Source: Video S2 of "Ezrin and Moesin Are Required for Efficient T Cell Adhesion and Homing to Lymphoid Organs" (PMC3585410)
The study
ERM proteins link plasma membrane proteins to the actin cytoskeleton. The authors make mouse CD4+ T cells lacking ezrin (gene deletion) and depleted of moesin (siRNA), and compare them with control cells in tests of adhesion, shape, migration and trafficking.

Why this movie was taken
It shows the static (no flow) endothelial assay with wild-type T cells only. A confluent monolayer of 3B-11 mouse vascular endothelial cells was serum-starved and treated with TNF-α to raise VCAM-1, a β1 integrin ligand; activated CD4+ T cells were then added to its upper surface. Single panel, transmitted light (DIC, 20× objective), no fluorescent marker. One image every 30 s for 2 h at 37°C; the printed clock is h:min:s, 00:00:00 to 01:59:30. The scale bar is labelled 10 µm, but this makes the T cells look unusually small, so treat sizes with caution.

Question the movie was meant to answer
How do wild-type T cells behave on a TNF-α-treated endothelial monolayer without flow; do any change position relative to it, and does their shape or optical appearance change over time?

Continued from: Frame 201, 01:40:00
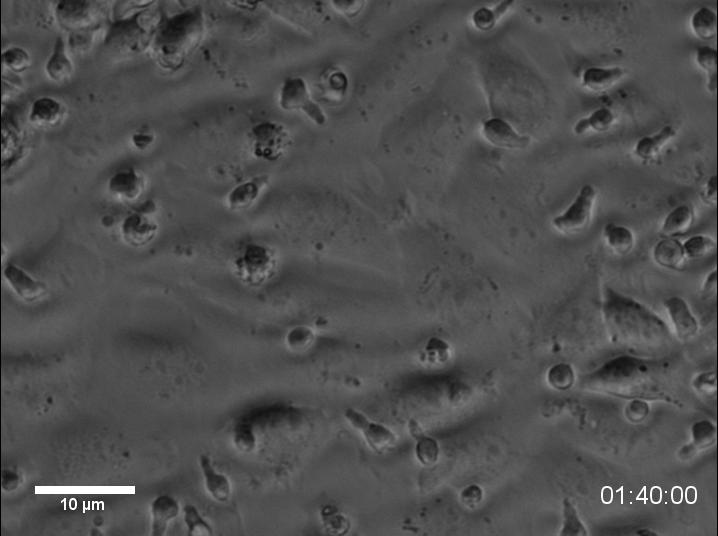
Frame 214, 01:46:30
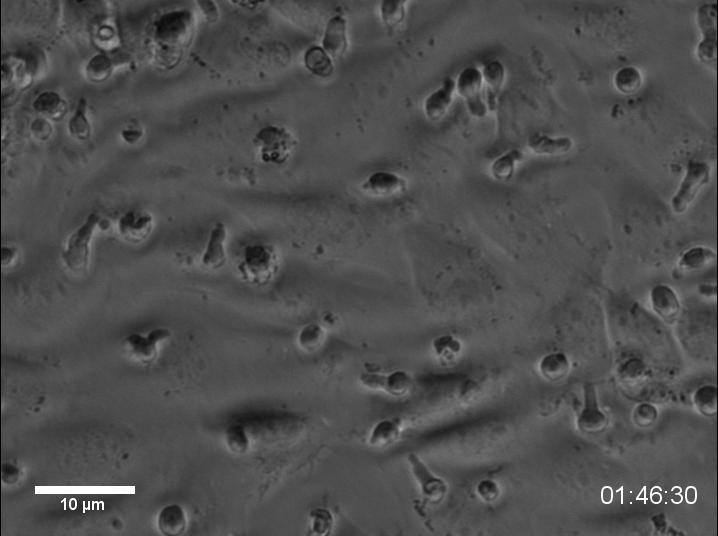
The endothelium around the granular cell relaxes again, so the contraction I proposed looks reversible rather than terminal. The raised triangle and the dark spindle below it persist to about 01:43:00, then flatten; by 01:46:30 mostly fine edges and one small dark body remain, probably after actomyosin tension fell and the cells respread.

During this, a tailed T cell travels down the triangle's near side. By 01:44:30 a pale, curved form lies along that border, and a sharply outlined, uropod-bearing cell is nearby by 01:46:30. Brief entry and re-emergence is possible, but reversible spreading on top is as likely.

Farther up, several T cells crawl to a fine-edged endothelial cell, uropods trailing. Some flatten at its border at 01:44:30, yet five polarised cells are sharply outlined around it at 01:46:30, which suggests probing without commitment. Lower down, a T cell passes over the lower-left endothelial cell, still contrasty, and continues to the large lower-centre one, where a new ridge has risen since 01:43:00. The cell near the clock stays put.

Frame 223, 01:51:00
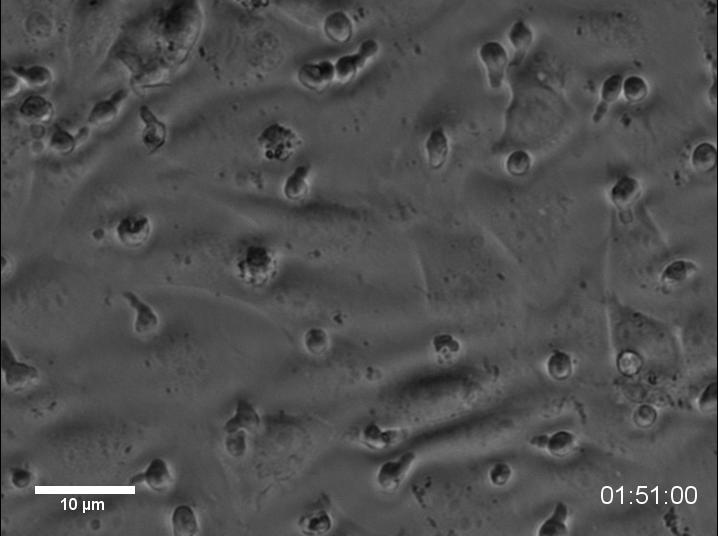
Polarised T cells keep crawling over the endothelium, and this interval adds no strong new crossing. In the upper left, one crawls to a rounded granular body, runs alongside it from 01:48:00 to 01:49:30 and moves on, alternating a narrow and a fanned front ahead of its uropod. Another crosses the raised lower-centre endothelium with a sharp outline, so ridges do not block crawling. A third leaves the vesicle-rich body and meets the cell at the lower-left endothelial cell.

The group at the fine-edged endothelial cell disperses. One member looks small and pale at the lower border from 01:48:00, and a round, sharp cell is there by 01:51:00, probably reversible flattening, though brief entry is possible. At the granular endothelial cell, a small tapered body rises at 01:50:00 beside the one dark body that had remained there. It may be a T cell coming up from below, or part of the endothelial cell itself.

The upper-left body left by division broadens and extends a thin, frayed margin by 01:51:00, as a daughter cell does when it respreads. Near the former triangle, fine edges define flattened endothelium, supporting relaxation.

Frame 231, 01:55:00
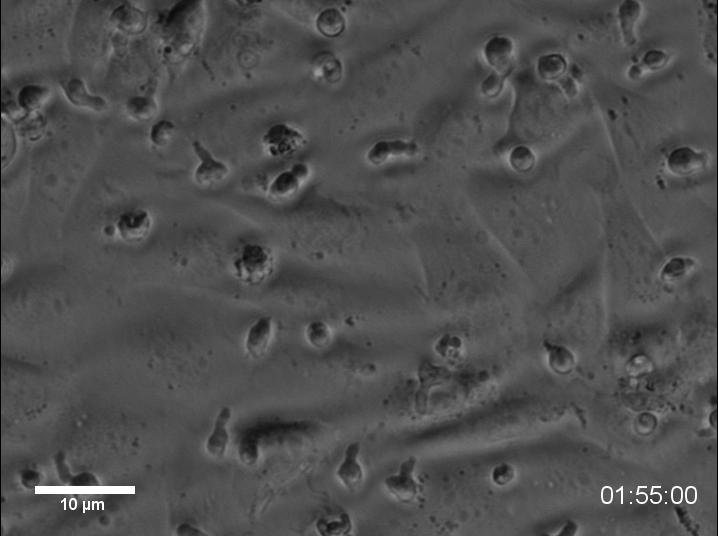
T cells crawl through and around endothelial folds, and both low-contrast episodes here prove brief. One T cell crawls to the lower border of the granular endothelial cell, bends into a crescent around the stationary round cell by 01:53:30, and continues past it, dark and sharply outlined again by 01:54:00. It therefore squeezed around a neighbour on top. The second reaches the lower-centre ridges, climbs between them as an outlined, tailed cell by 01:54:00 and lies across the upper ridge at 01:54:30. By 01:55:00 it is paler among crumpled, lobed folds, so part of it may be wedged under the endothelial edge, or the folded endothelium may simply mask it.

At the lower-left endothelial cell, the dark ridge has lengthened by 01:52:30 where T cells had been in contact, probably through edge contraction. A polarised T cell leaves its far side, so contact is again not commitment.

Also on top, one T cell crawls from beside the upper granular body past the vesicle-rich one, never losing its outline. Another follows as far as the first body. The upper-left body left by division loses much of its relief, which fits respreading.

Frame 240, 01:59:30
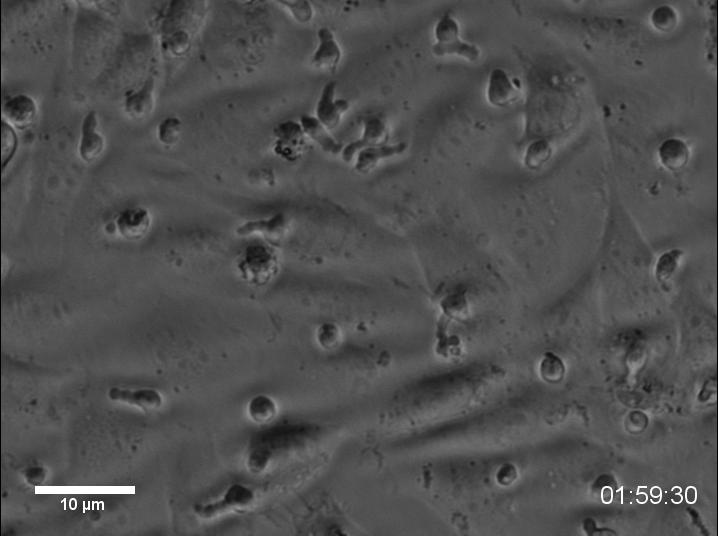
The T cell at the lower-centre ridges comes out on the far side. By 01:55:30 it is a dark, sharply outlined cell beside the upper ridge, and the crumpled folds give way to a smooth ridge. It then polarises and crawls, uropod trailing, to a small granular body. Followed from frame to frame, it passed over or partly under the endothelial edge in about two minutes and did not stay below. At the granular endothelial cell, a tapered form keeps changing shape to the end, so its position remains open.

Other T cells still search. One crawls to the lower-left endothelial ridge, then rounds up there by 01:58:00, while another touches the ridge at 01:56:30 and leaves. Several gather beside the upper granular body, and one stops against the vesicle-rich one. The cell near the clock stays put.

Over two hours without flow, wild-type T cells polarise, stall and repolarise on top, and several also move below. At least six visibly lost their sharp outline at an endothelial edge and then remained flat for minutes, most of them by the granular endothelial cell. Brief paleness elsewhere was only spreading. Transmitted light shows these passages as a change in shape and contrast; it does not resolve the gap they used.

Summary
Activated T cells settle on inflamed endothelium, hold on through integrins (known from other work) and search for places to cross. Contrasty cells are few at 00:00:00 and plentiful by 00:52:30. Most polarise, with a rounded front and a narrow trailing uropod, as expected when actin assembly pushes the front and myosin contracts the rear. They crawl several cell lengths, stall, round up and repolarise.

From 00:06:00 some T cells slip below. At an endothelial edge they lose their sharp outline within about 30 seconds to two and a half minutes, become broad and flat, and keep moving. One granular endothelial cell is a repeated site: two arrive by 00:10:30, a third by 00:34:30, and others enter at its borders at 00:47:00–00:48:30, 00:59:30–01:01:00 and 01:02:00–01:03:30. They crowd there until about 01:20:00, then disperse beneath the sheet, and some probably resurface at 01:26:00. Another T cell enters in the upper centre at 00:40:00–00:41:00.

The endothelium is active too. One cell rounds up and divides by 00:32:00, and a second rounds by 01:04:30 and divides at about 01:22:30. Edges contract and relax around 01:40:00–01:46:30. T cells are still searching at 01:59:30.

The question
Largely answered. Wild-type T cells adhere, crawl and change shape without flow, alternating between polarised and round. Some also change position relative to the endothelium. Their contrast falls by about half or more at an endothelial edge, and they then stay flat and smooth-edged while travelling, for example from 00:10:30 to beyond 00:29:30 and from 01:28:00 to 01:34:30. In a study that also imaged contact with the substrate, T cells beneath endothelium likewise lacked the dark periphery seen on top, lay flatter and covered more area (PMC5810271).

Brief paleness is different. Cells that pale and sharpen again within a minute or two (00:37:00, 01:44:30) probably only spread on top, a known false positive (PMC9254146). At least six entries are visible, but identities are lost in the crowd, so the total cannot be counted. The gap is never resolved, so a route between cells is only suggested. Without ERM-deficient cells, the role of ezrin and moesin is not tested.

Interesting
1. T cells gather beneath one endothelial cell. Roughly six enter or arrive there between 00:08:00 and 01:03:30, though much endothelium is available. A weak junction with few focal adhesions, local chemokine, or earlier T cells easing the way could make it a preferred exit. The clustering is clear, the cause is not. Test: label junctions and focal adhesions, and map entries in many fields.

2. Some crossed T cells may return. Pale forms reach a ridge by 01:23:30, and two sharply outlined cells stand there at 01:26:00 with no approach on top. Without flow or a chemokine below, little may hold them underneath. This is probable, not proven. Test: confocal z-stacks with separately labelled T cells and endothelium, with and without chemokine below.

3. One round cell near the clock drifts in at about 00:15:00 and barely moves from 00:17:00 to 01:59:30 while its neighbours crawl. It may be adherent but unable to polarise, or dying. Its immobility is clear, its identity as a viable T cell only probable. Test: T cell and viability labels, with LifeAct imaging or chemokine addition.

